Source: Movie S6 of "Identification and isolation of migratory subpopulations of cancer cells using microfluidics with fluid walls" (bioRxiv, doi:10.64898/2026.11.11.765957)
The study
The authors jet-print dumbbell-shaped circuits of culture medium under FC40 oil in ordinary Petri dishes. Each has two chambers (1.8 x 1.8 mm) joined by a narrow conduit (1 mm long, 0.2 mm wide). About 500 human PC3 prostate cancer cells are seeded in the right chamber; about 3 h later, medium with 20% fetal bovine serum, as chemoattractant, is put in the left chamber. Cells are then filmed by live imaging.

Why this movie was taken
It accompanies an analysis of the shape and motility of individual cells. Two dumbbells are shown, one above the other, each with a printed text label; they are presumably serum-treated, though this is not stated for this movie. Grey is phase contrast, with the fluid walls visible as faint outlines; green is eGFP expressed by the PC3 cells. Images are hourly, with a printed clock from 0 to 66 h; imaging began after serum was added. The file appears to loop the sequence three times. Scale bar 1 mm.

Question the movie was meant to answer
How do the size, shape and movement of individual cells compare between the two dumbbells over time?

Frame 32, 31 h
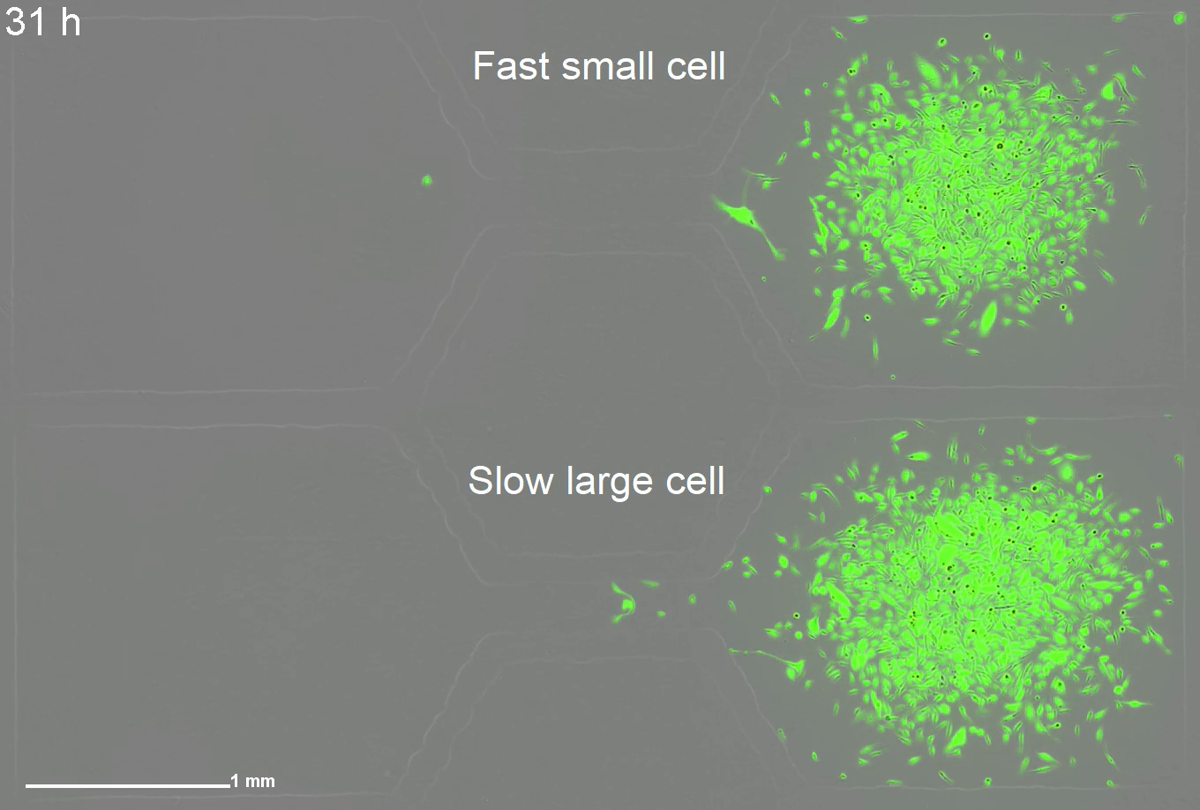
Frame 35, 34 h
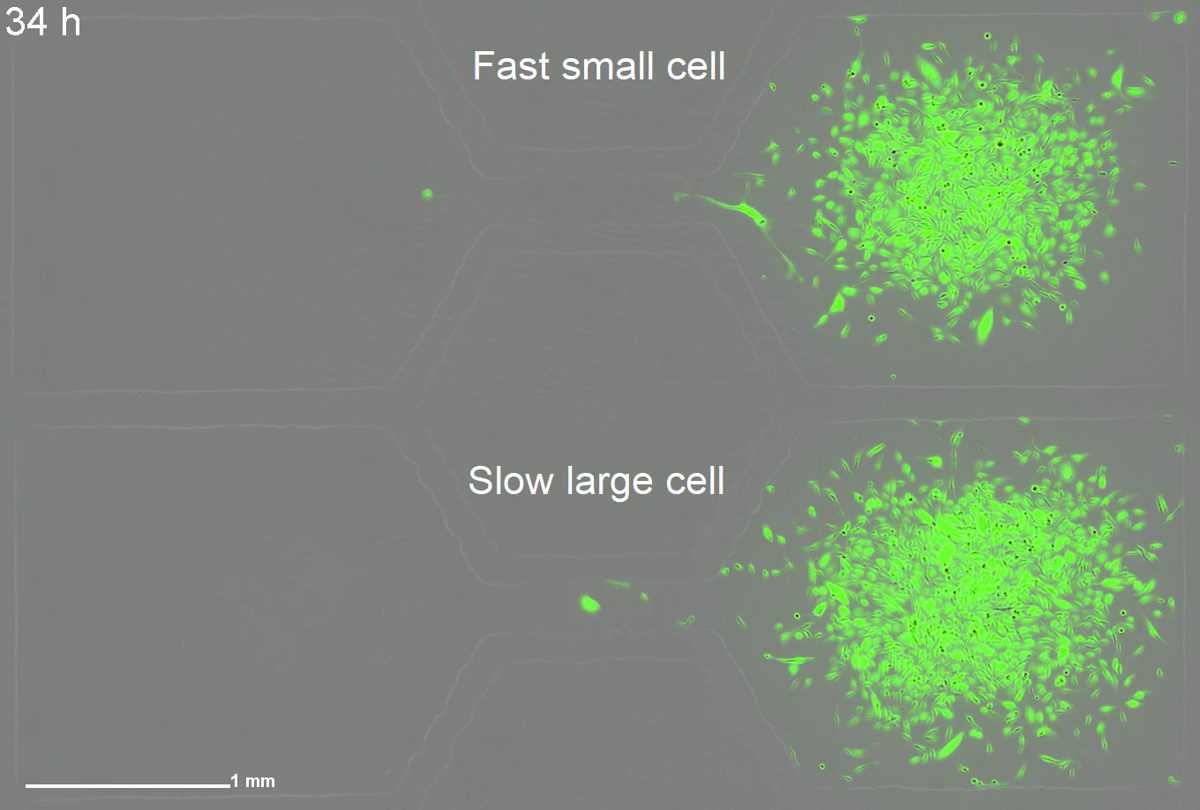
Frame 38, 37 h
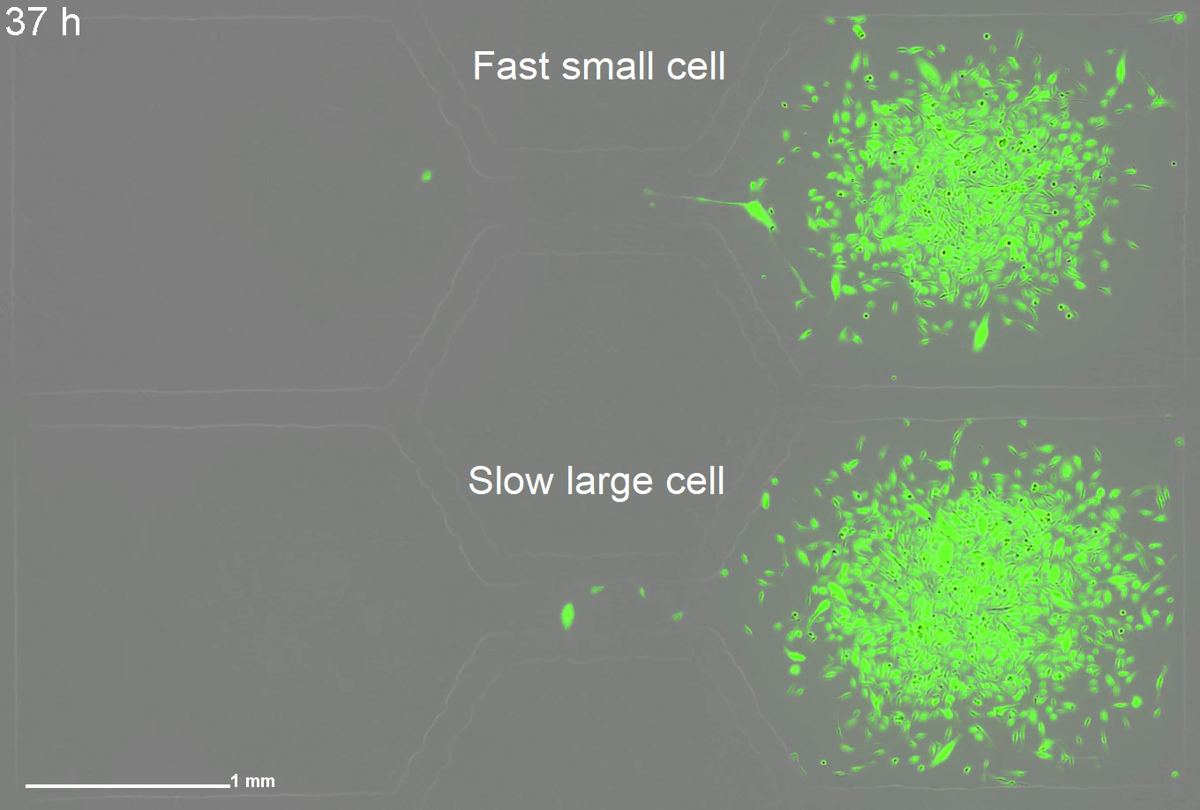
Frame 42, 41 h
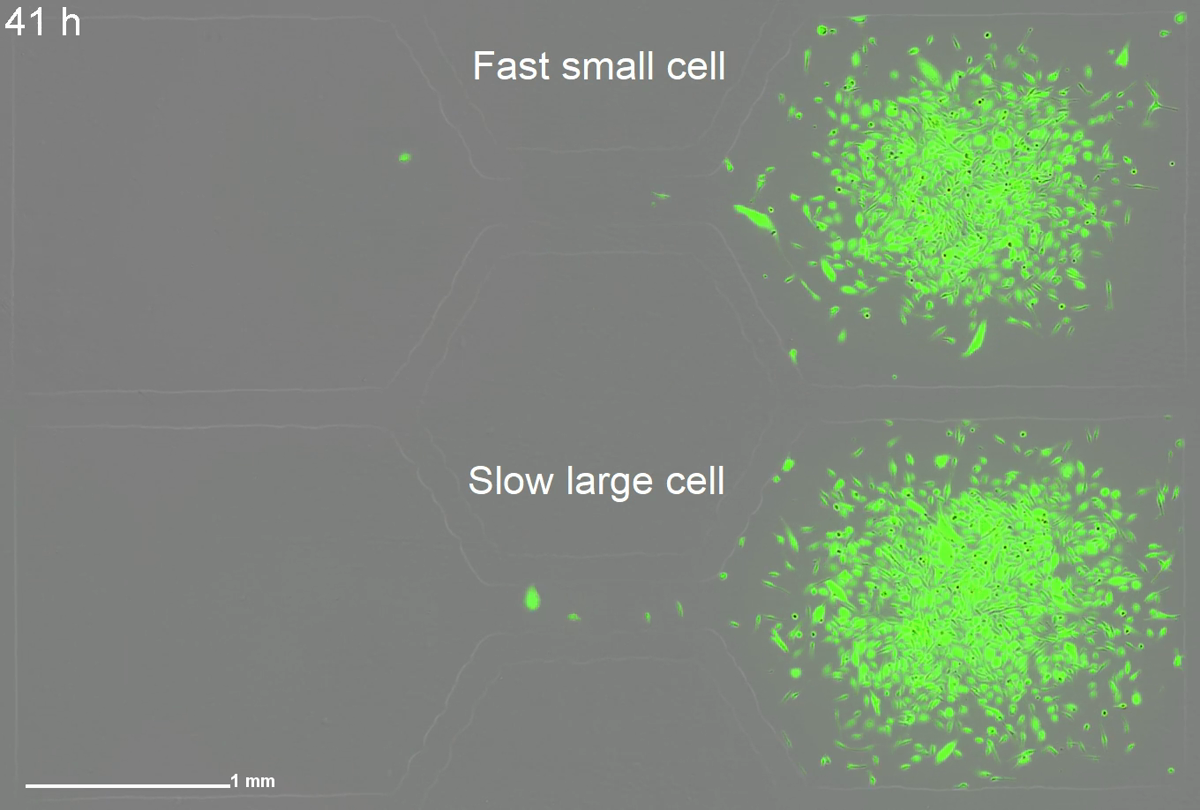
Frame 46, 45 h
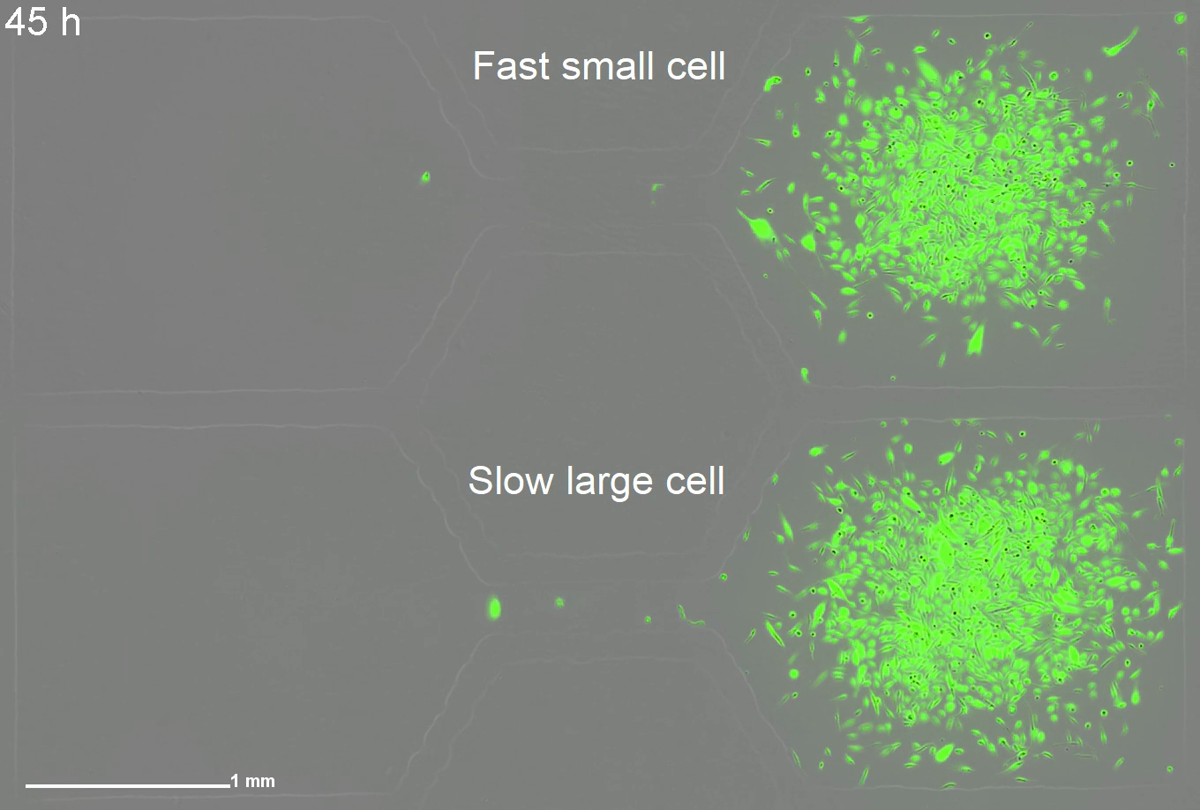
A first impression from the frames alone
Both colonies nearly stop moving, at different times, while their cells are still alive enough to keep shape. Isolated rim cells of the 'slow large' colony slow from about 17 µm per hour near 30 h to about 4 µm per hour by 43-45 h. The 'fast small' colony makes the same transition later, reaching about 2-4 µm per hour after 52 h. The two circuits sit side by side in one field, so an incubator-wide or light-dose effect should have hit both together. A circuit-specific cause is more likely, such as nutrient depletion or acidification scaling with cell number, or contact arrest. If that is right, assay readouts after about 40 h report medium exhaustion as well as chemotaxis.

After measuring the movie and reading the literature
Cells left behind nearly freeze; most migrants keep moving
After about two days in a tiny drop of medium, most prostate cancer cells in the crowded seeding chamber nearly stop moving, in all six circuits measured, while most of the few cells that have left it (16 of 19 tracked) still move; a spent or acidified drop is the likely but untested cause.

The observation is real. In the 'slow large' dumbbell the median speed of isolated rim cells falls from 12.8 um/h at 36-38 h to 3.7 at 45-47 h and about 1.5 later; in the 'fast small' one it falls from 11.6 at 45-47 h to 1.9 at 54-56 h. A measure that needs no tracking steps up at 42 h and 49 h, and does so between 42 and 50 h in six of six dumbbells.

The cause is untested. No movie has medium replacement, a pH or glucose signal, a viability stain, low density or high volume. The reader's argument that the circuits share a field also fails: Movie S1 shows them in different rows and columns of a montage, and crops were stabilised separately.

The movies hold a better control. Tracked with one rule, 38 of 50 seeding-chamber cells move at 28-38 h but only 17 of 93 at 52-62 h. In those late hours 16 of 19 cells outside still move: 5 of 6 in the left chamber and 11 of 13 in the conduit. Light, temperature, evaporation or imaging faults should not spare them. Exceptions count: three outside cells are still, and in S3 7 of 19 chamber cells remain above the cut-off. The outside cells selected themselves by migrating, so this cannot separate place from a robust cell type.

In the two S6 colonies the core and the isolated rim stop within about three hours of each other, against contact arrest. Colonies with more green area stop earlier (Spearman -0.6 to -1.0 from 5 h onward, n = 6), but starting area gives only about -0.4. Fig. S7 shows counts falling after day 1 at 150 nl and growth lasting longer at 450 nl. Against simple depletion, Fig. S5 conduit entry levels off at similar times for 125, 250 and 500 cells. I put a local medium change at about 60%; lack of serum and early death remain open.

The paper reports that small volume limits proliferation; the text and figures I looked at do not show the arrest. The nearest paper I opened sets a medium-per-cell threshold for stem-cell phenotype, and another shows motility loss in T cells without glucose or in lactic acid. What is left is a practical caution: in these six circuits, after about 42-50 h, migrated and non-migrated cells no longer share the same conditions or the same ability to move, and which of the two differs first is unknown.

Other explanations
1. No serum in the seeding chamber (about 10%): Methods and Fig. 3 confirm serum-free medium on the right, which fits the spatial contrast. Against: cells moved for over 40 h first and the fall is steep. Exhaustion of residual or autocrine factors would count as a local medium change.
2. Death of the population from another cause (about 10%; may also be the endpoint of the main explanation): rounding reaches 34-46% and Fig. S7 counts fall after day 1. Against: area falls only 3-10% and many spindle shapes persist. No viability stain.
3. Incubator-wide, light-dose, temperature or oil failure (about 7%): for, all six stop within 42-50 h. Against, 16 of 19 outside cells still move under the same light.
4. Osmolarity from evaporation (about 5%): should reach the left chamber too, where 5 of 6 cells still move.
5. Contact arrest or crowding (about 5%): isolated rim cells stop close to the same time as the core; green area is flat or falling.
6. Image artefact (about 3%): excluded by in-frame moving cells.
Not a rival for the arrest but for the contrast: outside cells may be an intrinsically robust, self-selected subset. The movies cannot separate this from position; only eight conduit tracks and one left-chamber track exist before arrest, too few for a before/after test in the same cells. Some S6bot conduit followers slow (33 to 17 um/h over 40-63 h), which favours neither cleanly.

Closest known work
Nearest opened: PMC4195690 (passages): C17.2 neural stem cells in microchannels change phenotype when medium per cell per hour falls below 83,000 um3. Same: medium per cell limits a miniaturised culture. Differs: differentiation over weeks, no motility.
PMC7753121 (opened, passages): glucose-free medium and lactic acid reduce cytotoxic T cell motility. Same: the proposed causes can stop cells. Differs: T cells, imposed medium, collagen.
PMC11189932 (opened, keyword search only): fluid-walled gradient conduits; no match for nutrient, depletion, waste or viability.
PMC4162142 and PMC6072847 (search abstracts only): glucose depletion affects thyroid cancer cells (survival, migration) and cuts plasmablast migration by 67%; depletion imposed, not self-made.
Left as new: the timed, chamber-confined motility arrest in this assay, with most cells outside the chamber still moving. Seven searches only, so absence in print is weakly tested.

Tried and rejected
A first drift test included the static scale bar and returned false zeros; replaced by wall positions. Row-profile seam search inconclusive. S4 outlines too sparse. Rim-ring correlation failed in S2 and was unreliable in S3, so rim/core timing rests on two colonies. My first inside/outside comparison used a looser link limit outside (28 v 12 px) and pooled still and moving conduit cells; it was replaced by the equal-limit per-cell count, which lowered the claim from 'cells outside keep moving' to 16 of 19. The 'perfect' area correlation depended on threshold and window and is no longer stressed. The reader's same-field argument was dropped. Contact arrest is disfavoured.

